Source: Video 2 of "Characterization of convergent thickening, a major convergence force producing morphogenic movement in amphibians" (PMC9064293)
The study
The authors study tissue movements around the blastopore in Xenopus laevis gastrulae. They cut out regions of the embryo and film them in culture, to separate what a tissue does by itself from what its neighbours impose on it.

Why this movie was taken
It shows two 'giant' sandwich explants from normal, untreated embryos. Each is made of two whole marginal zones, cut open ventrally and pressed together inner face to inner face. Left: bottle cells and some vegetal endoderm kept. Right: made without bottle cells. No fluorescent marker; the contrast includes natural pigment. At the start, the animal side is up: the darker upper region is generally the non-involuting marginal zone (NIMZ), the paler lower region the involuting marginal zone (IMZ). Filming starts at about Stage 10.25 (about 30 min after gastrulation onset), just after release from the cover glass; 3 min per frame, total 10 h 15 min. Each panel has its own clock; the two are offset. Scale bar 1 mm.

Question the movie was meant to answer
How do the shape and proportions of the isolated marginal zone change over time, and does having bottle cells make a difference?

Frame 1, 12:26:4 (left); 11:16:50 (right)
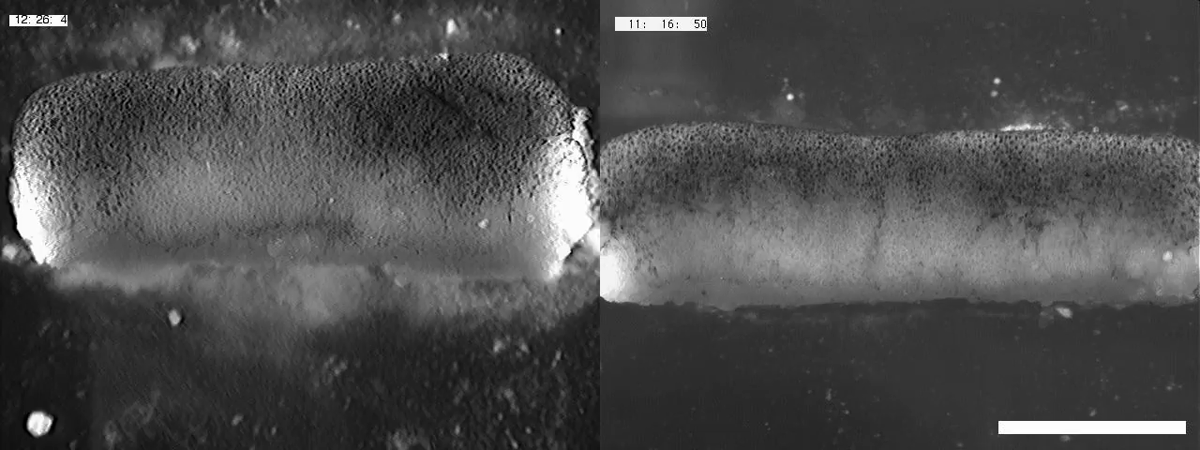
Each explant is an isolated marginal zone, the belt of cells that normally rings the blastopore. Because it was cut ventrally and opened flat, dorsal tissue should lie mid-length, with ventral tissue at the two ends. Its darker animal part, the NIMZ, consists of prospective ectoderm, including neural tissue dorsally; the paler IMZ holds prospective mesoderm beneath a surface layer of endoderm. In the embryo, the IMZ rolls inside while the belt shortens around its circumference, squeezing the blastopore shut. Other work shows two ways of doing this: convergent thickening, in which narrowing tissue gets deeper, and convergent extension, in which cells intercalate mediolaterally and the tissue lengthens. Bottle cells constrict their apices and help start involution. Freed from the rest of the embryo, each sandwich can reveal which shape changes the belt generates itself, and whether bottle cells are needed.

Neither explant has visibly converged or extended: both are broad, nearly rectangular strips, roughly 3 mm mediolaterally and 1 mm animal-vegetally. In the left explant, a dark band at mid-length, just above the vegetal margin, is probably the dorsal bottle cells, their pigment concentrated by apical constriction; the narrow paler strip between it and the margin is probably the retained vegetal endoderm. The granular patch beyond the margin is more likely loose cells stuck to the dish. The right explant shows no such dark band, but a narrow pale rim runs along its cut edge too.

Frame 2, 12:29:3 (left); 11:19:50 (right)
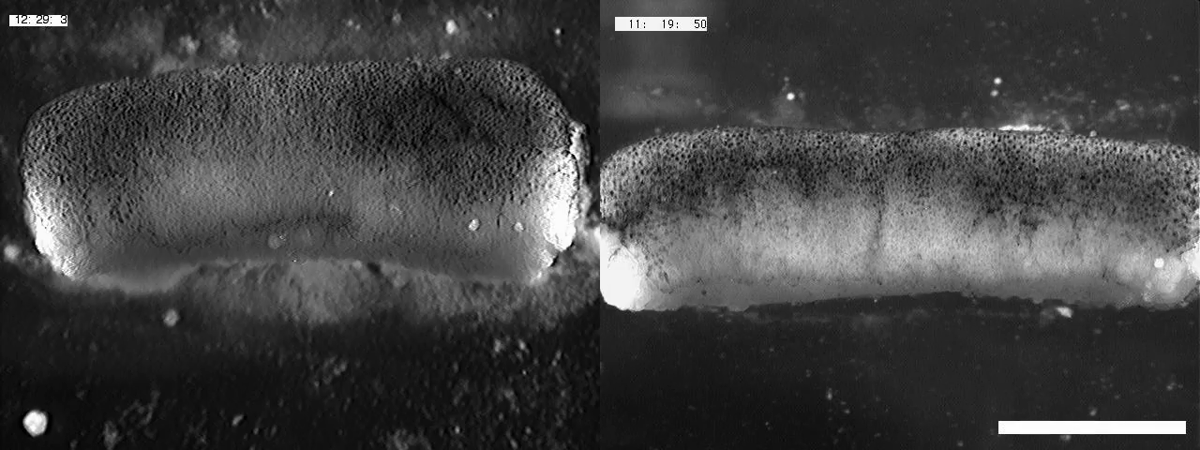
Both explants have begun to bend within one 3-minute interval, as their IMZ side shortens mediolaterally more than the NIMZ side. In the left explant, the vegetal corners draw inward and the vegetal margin arches, shortening by very roughly 8%, while the full width falls by only a few percent. The right explant shows the same shallow arch, with its ends tipping vegetally, although the image edge crops them and prevents a width measurement.

This is probably too fast for much cell rearrangement. Release from the cover glass likely lets the flattened tissue recoil and round up, and existing tension around the IMZ could explain the vegetal bias. Active convergent thickening may be starting, but tissue depth is not visible here, and simple elastic recoil remains possible.

Because the right explant bends without bottle cells, their apical constriction is not required for this early response. Neither explant shows a localized extension along the animal-vegetal axis.

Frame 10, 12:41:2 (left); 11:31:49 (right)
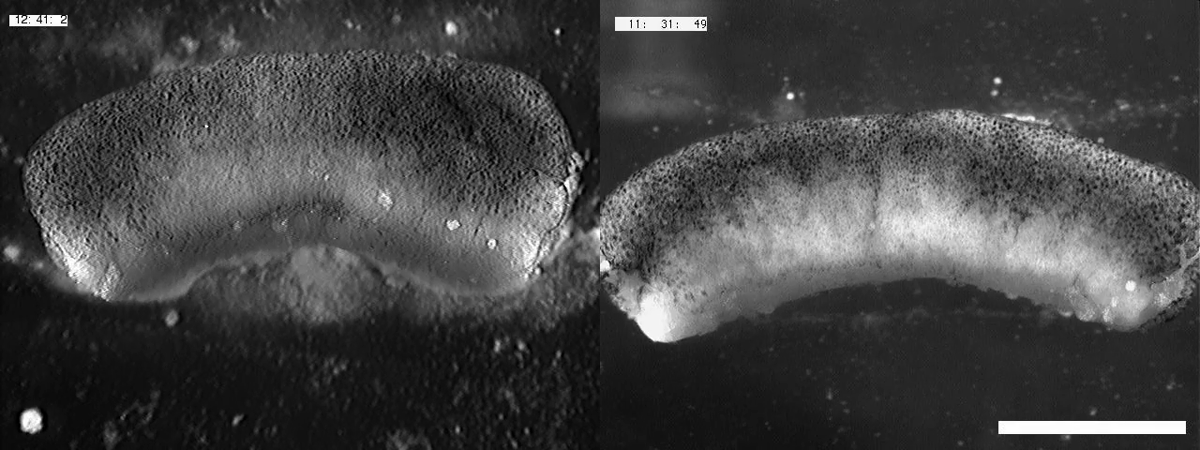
The IMZ keeps shortening mediolaterally in both explants while the NIMZ does not, so each flat belt bends into an arc with the IMZ on its concave side. Over about 12 minutes, the distance between the vegetal corners falls by roughly 10% on the left and perhaps 15% on the right. Some of that comes from bending, but the vegetal margin itself also appears shorter. In the left NIMZ, surface marks on opposite flanks move about 5% apart, so this outer tissue is being stretched around the arc.

The bending progresses through the interval rather than stopping after one jump. This favours active convergence over simple elastic recoil, although slow viscoelastic relaxation could still contribute. Mid-length animal-vegetal height is nearly unchanged, and marks along the left dorsal midline keep their animal-vegetal spacing, so the converging tissue has probably gone into depth. That fits convergent thickening, but depth is not visible here.

The explant without bottle cells curves at least as much, so sustained IMZ shortening does not require the bottle cells that were removed. On the left, the granular patch beneath the arch stays fixed to the dish while the margin slides away from it, so it is probably loose cells and exerts no visible hold on the explant.

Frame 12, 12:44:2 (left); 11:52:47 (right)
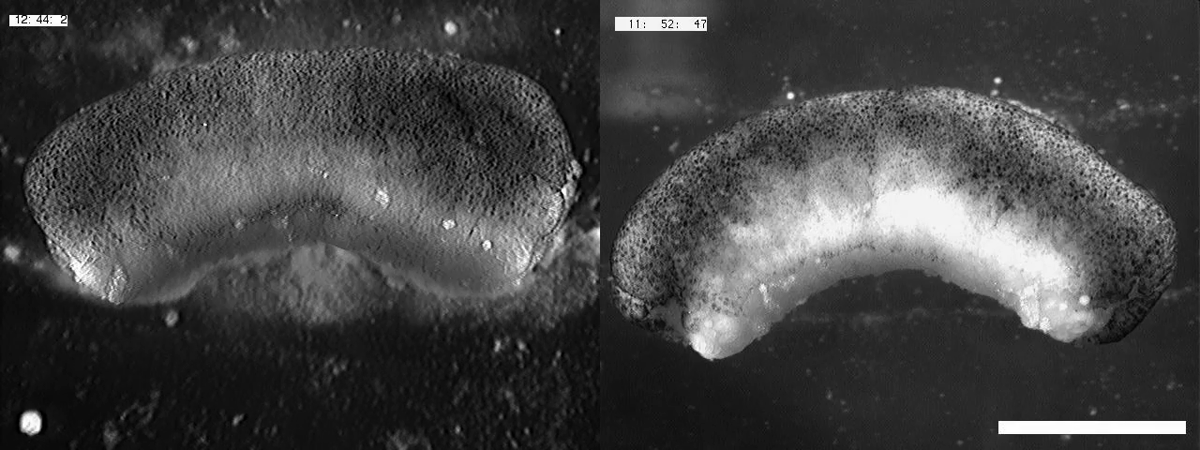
The explant without bottle cells keeps converging. It appears to change far more than the left one mainly because its clock advances 21 minutes, against 3 on the left, where the arc tightens only slightly.

On the right, the IMZ's vegetal corners come roughly a quarter closer together. Allowing for curvature, the vegetal margin itself still shortens by perhaps 15–20%, so this is more than bending. The NIMZ stretches around the outside of the arc. Mid-length animal-vegetal height rises by less than a tenth, and no dorsal protrusion forms, so most converging tissue has probably gone into depth, as in convergent thickening. The IMZ looks brighter, which would fit a bulging surface, but lighting could do the same.

Convergence sustained for over half an hour makes simple recoil less likely and needs no bottle cells. At the ventral ends, the ragged cut edges have become smoother, probably as the two epithelia heal together.

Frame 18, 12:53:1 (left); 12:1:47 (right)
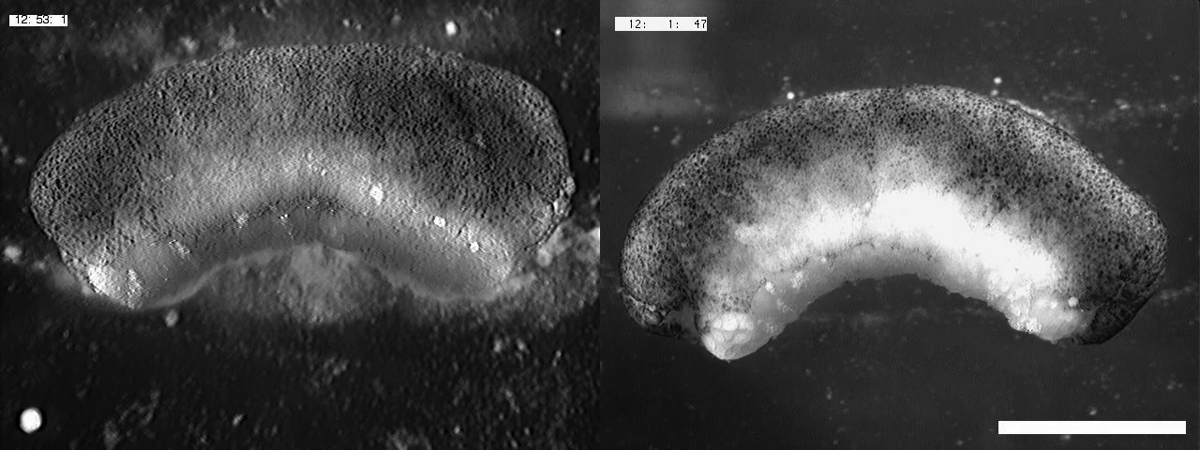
The IMZ keeps converging in both explants. Both clocks now advance 9 minutes, so the two can be compared directly. The vegetal corners draw together by roughly 8–10% in each, while full width falls by only about 2–4%, so the difference still bends the NIMZ around the outside of the arc. The matching pace with and without bottle cells suggests they do not noticeably speed or slow convergence at this stage.

The movement is gradual, and the left explant narrows about as fast as it did earlier. A recoil should be fading by now, so active, sustained force generation is more likely. Mid-length animal-vegetal height rises by only a few percent and no dorsal extension appears, which still fits convergent thickening, probably from IMZ cells packing into a deeper, narrower mass.

At the right explant's ventral ends, pale inner tissue remains exposed between pigmented flaps, so epithelial healing there is incomplete.

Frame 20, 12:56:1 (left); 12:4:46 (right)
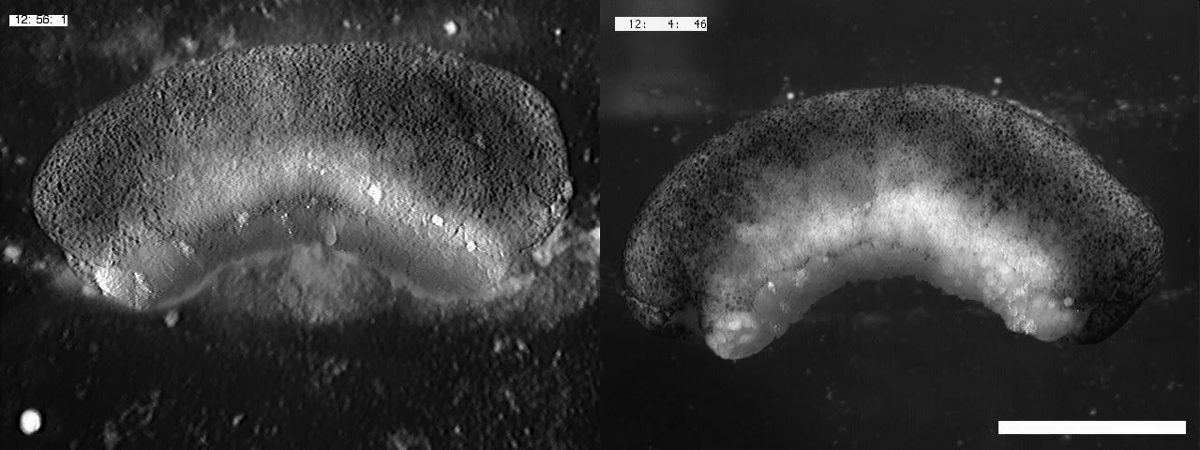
Both marginal zones continue to converge slowly, with no new behaviour in these 3 minutes. Full width falls by only about 1% in each and the vegetal corners edge together by a few percent at most, close to what can be measured. This fits the gradual pace already seen, but is too small to compare the explants. Animal-vegetal height is essentially unchanged and no dorsal extension has begun, so convergent thickening remains the likelier mode.

The right panel darkened within one frame, an exposure change that uncovers its IMZ. The IMZ is still about three times as bright as the NIMZ, against a little over twice at the start, so its surface probably has tilted or bulged toward the light. A broken dark line now runs along the boundary between the finely textured IMZ and the pale vegetal rim, over roughly a third of its length, with larger pale cells beginning to round up beside it toward one ventral end. It resembles the bottle-cell line of the left explant. Some remaining or newly forming bottle cells may therefore be constricting here, although a groove at the boundary would also look dark. Other work describes bottle cells forming dorsally first and then laterally and ventrally.

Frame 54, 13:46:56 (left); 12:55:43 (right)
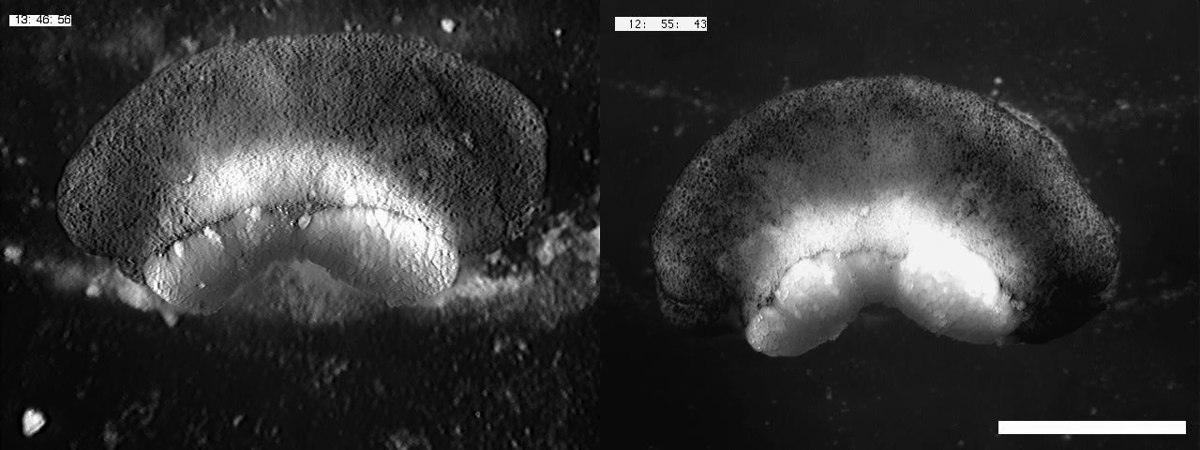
Both marginal zones keep converging, with the IMZ still shortening mediolaterally more than the NIMZ. Over 51 minutes, the vegetal corners draw together by about 20% on the left and 25% on the right, while full width falls by roughly 10% and 13%. Convergence is slower per minute than before, so early recoil may have added to the initial rate. Its persistence still points to active force.

A second change begins beneath this. Surface marks along the dorsal midline, spanning the NIMZ-IMZ border, move apart animal-vegetally by about 25-30% in both explants, having kept their spacing until now. Convergent extension may be starting, as expected around Stage 10.5 (PMC5896886), though a surface stretched over a thickening bulge would also lengthen. Total height rises by only 10-20% and no tongue protrudes.

The dark line at the vegetal edge of the IMZ has spread from mid-length along nearly the whole boundary on the left and over at least half of it on the right, and pale tissue rounds into lobes below it. Apical constriction spreading from dorsal toward ventral would produce this, and the lobes support convergent thickening, although glare exaggerates them. The lobes are probably vegetal endoderm, but could include deep cells uncovered as the surface contracts. Because the line forms on the right too, that explant may not be wholly free of bottle cells. Vegetal endoderm might slightly resist narrowing on the left, but explant variation could explain the difference.

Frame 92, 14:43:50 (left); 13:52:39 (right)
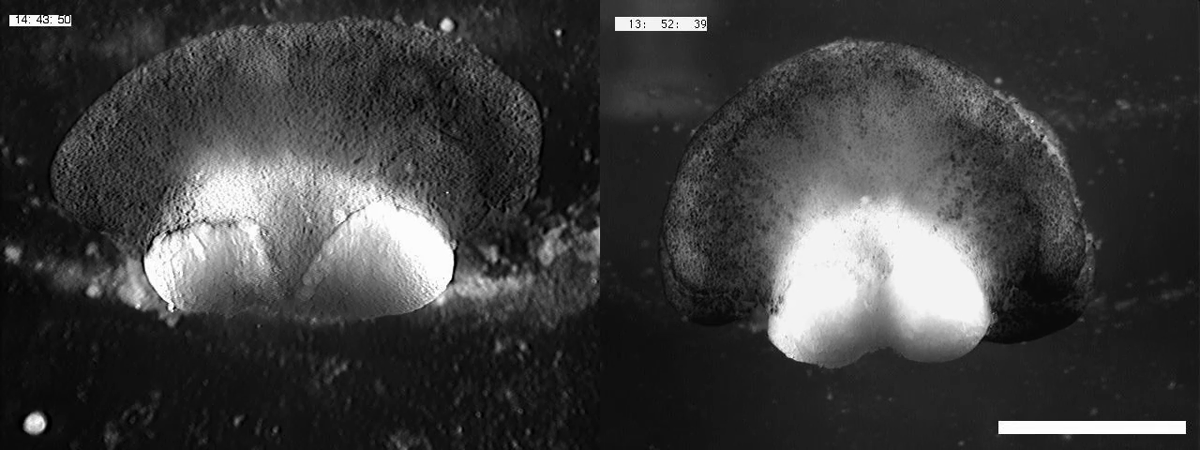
Convergent extension of the dorsal midline is now clear in both explants. Surface marks spanning the NIMZ-IMZ border move apart animal-vegetally by about 45% in 57 minutes on each side, and mid-length height rises by roughly a third on the left and two-fifths on the right, partly because the bulging lobes fill the arch. In the left explant the bottle cell-endoderm boundary dips at mid-length by 14:04 and then deepens steadily into a V, as a tongue of IMZ pushes vegetally between two pale lobes. In the right explant a patch of fine, dark-flecked tissue likewise advances between the lobes. The likely engine is mediolateral cell intercalation, which in other work begins dorsally at midgastrula, in deep cells hidden beneath this surface layer (PMC5896886).

The dark line breaks up at mid-length in both explants and leaves scattered dark cells on the advancing tissue, while it persists over the lateral lobes. Dorsal bottle cells are probably respreading, as they do from Stage 11 (PMC5896886), which would also let the surface lengthen; passive stretching could disperse the pigment too.

On the right, convergence continues: the vegetal corners draw in by about a fifth and full width falls by about 7%. On the left, overall width barely changes, so simple squeezing from the ends cannot easily explain the tongue. That stall weakens the matched convergence I described; retained endoderm may resist narrowing, though adhesion or explant variation could too.

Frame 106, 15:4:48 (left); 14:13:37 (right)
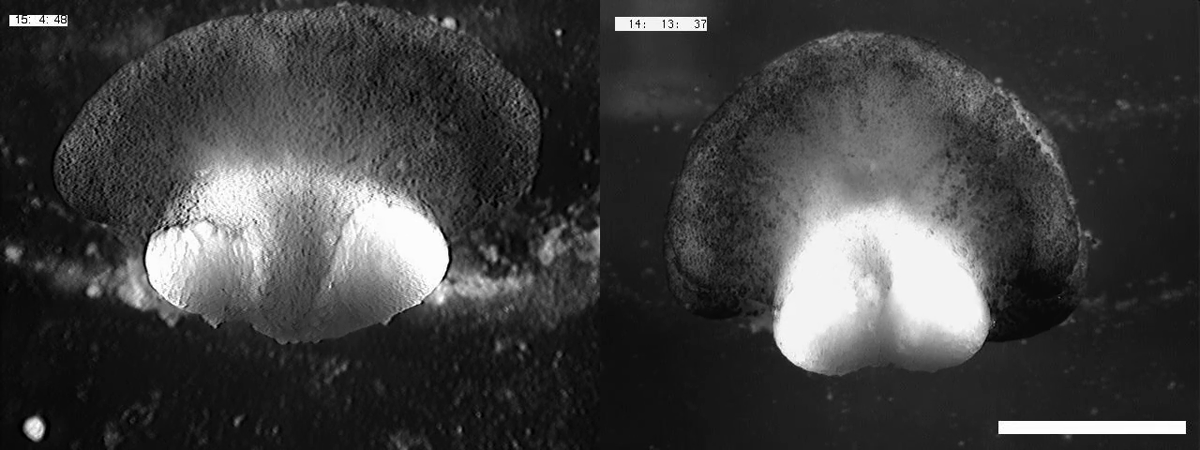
The dorsal IMZ keeps extending vegetally. In the left explant, the tongue between the endodermal lobes has reached the vegetal margin and pushed out there as a blunt protrusion, roughly 0.14 mm in 21 minutes. The NIMZ edge advances animalward about half as far, so mid-length height rises by around 13% while full width falls only about 1%. Such unequal changes suggest that some tissue is coming from depth: cells packed in during earlier thickening may now be feeding the extension. The tongue also broadens near its tip, so endoderm being parted and exposing IMZ probably contributes.

Without bottle cells, the right explant narrows by 2–3% and gains about 8% in height. Its mid-length margin advances faster than the flanking lobes, nearly filling the notch between them. This supports dorsal convergent extension here too, beyond lobes simply meeting. A darker zone forming at mid-length just animal to the bright IMZ may be a shallow constriction near the IMZ-NIMZ boundary.

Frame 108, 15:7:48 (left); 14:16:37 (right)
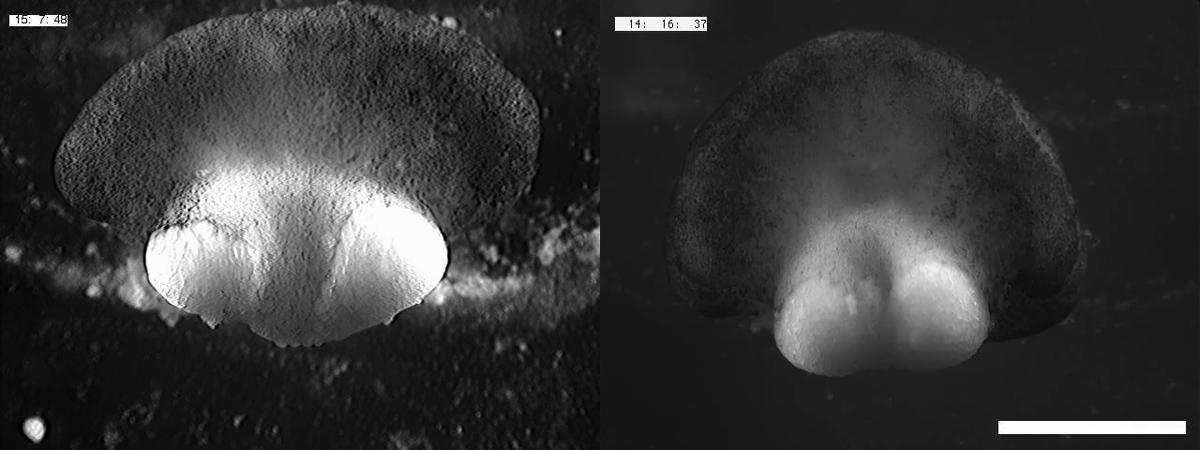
The dorsal IMZ of the left explant continues its slow vegetal extension: the tip of the tongue advances roughly 0.02 mm in 3 minutes, matching the previous pace, while the rest of the outline barely changes. Steady progress of this kind fits ongoing cell intercalation, though the step is close to what can be measured.

The right explant has not visibly changed shape. Its dimming is an exposure change, but it uncovers the tissue that glare had hidden. Finer-textured tissue, probably IMZ, arches over two smooth pale lobes and runs down between them along a shaded midline furrow. This resembles the left explant's tongue between its lobes, so the right lobes may include vegetal endoderm left at the cut edge, and the same dorsal extension is probably parting them.

The darker zone at the midline just animal to the IMZ keeps the same relative darkness after the exposure change, so it was not merely contrast against the glare. A shallow depression in the dorsal NIMZ remains possible.

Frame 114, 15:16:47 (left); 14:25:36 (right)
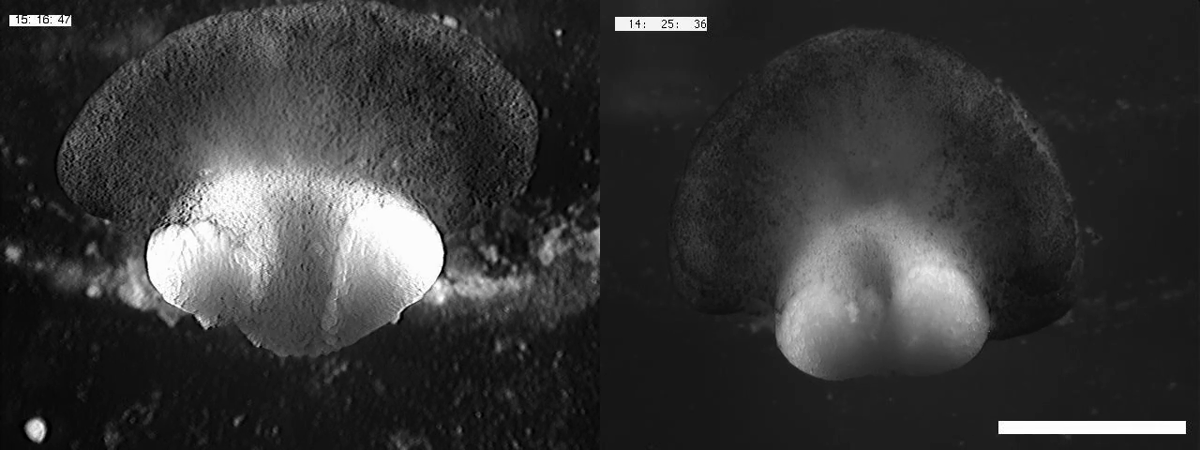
The dorsal IMZ keeps converging and extending in both explants. In the left one, the tongue's tip advances about 0.05 mm in 9 minutes, close to its earlier pace, while full width falls by roughly 1% and the width across the endodermal lobes by about 2%.

A small patch of pale cells on the tongue, beside one lobe, travels vegetally about as far as the tip and also shifts toward the midline. Tissue is therefore physically moving, not merely being uncovered as the endoderm parts. Because patch and tip move almost together, most of the lengthening over this short interval probably lies animal to the patch. Mediolateral intercalation there would both narrow the IMZ and push its vegetal end forward, but cell neighbour exchange is not resolved.

Without bottle cells, the right explant gains about 2% in height and loses about 1% in width. Its mid-length vegetal margin catches up with the lobes and nearly erases the notch, so bottle cells still appear unnecessary for dorsal extension.

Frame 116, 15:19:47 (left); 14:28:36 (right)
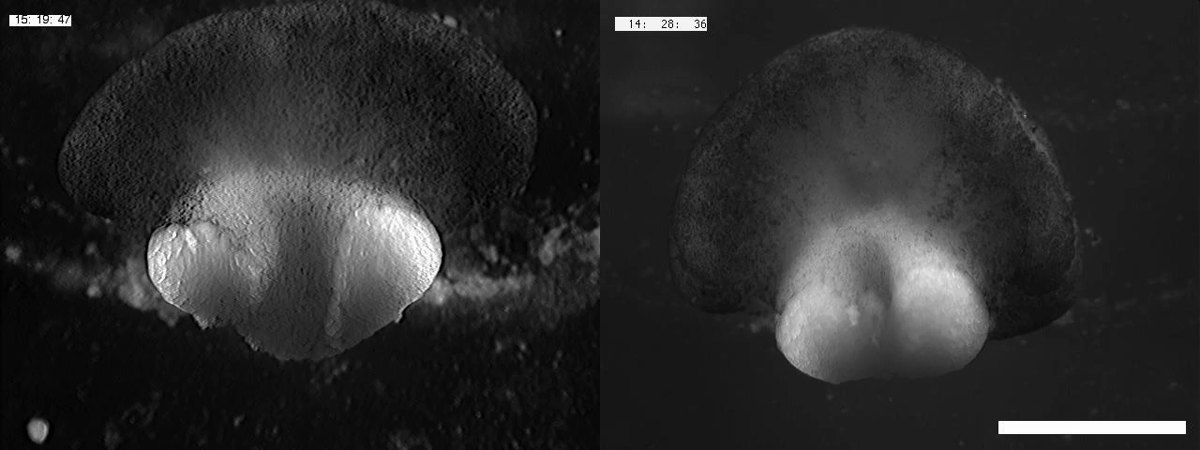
The dorsal IMZ of the left explant keeps extending at its established slow pace. The tip of the tongue advances about 0.02 mm in 3 minutes, near the measurement limit, while its overall width is unchanged. The right explant does not measurably narrow, and its vegetal margin moves by at most a similar amount, so this interval adds nothing to the comparison.

The left lobes look dimmer because of an exposure change, but it uncovers their surface. The fine-textured IMZ epithelium runs unbroken from the NIMZ border onto the tongue, with no blastopore-like lip or fold between them. The dorsal IMZ is therefore lengthening outward in the plane of the sandwich, not rolling inside as it would in the embryo. The flanking endoderm is coarser and carries streaks and ridges along the animal-vegetal axis. That fits cells squeezed mediolaterally by the converging IMZ or dragged along by the tongue, so the endoderm is probably being deformed passively, although force is not measured here.

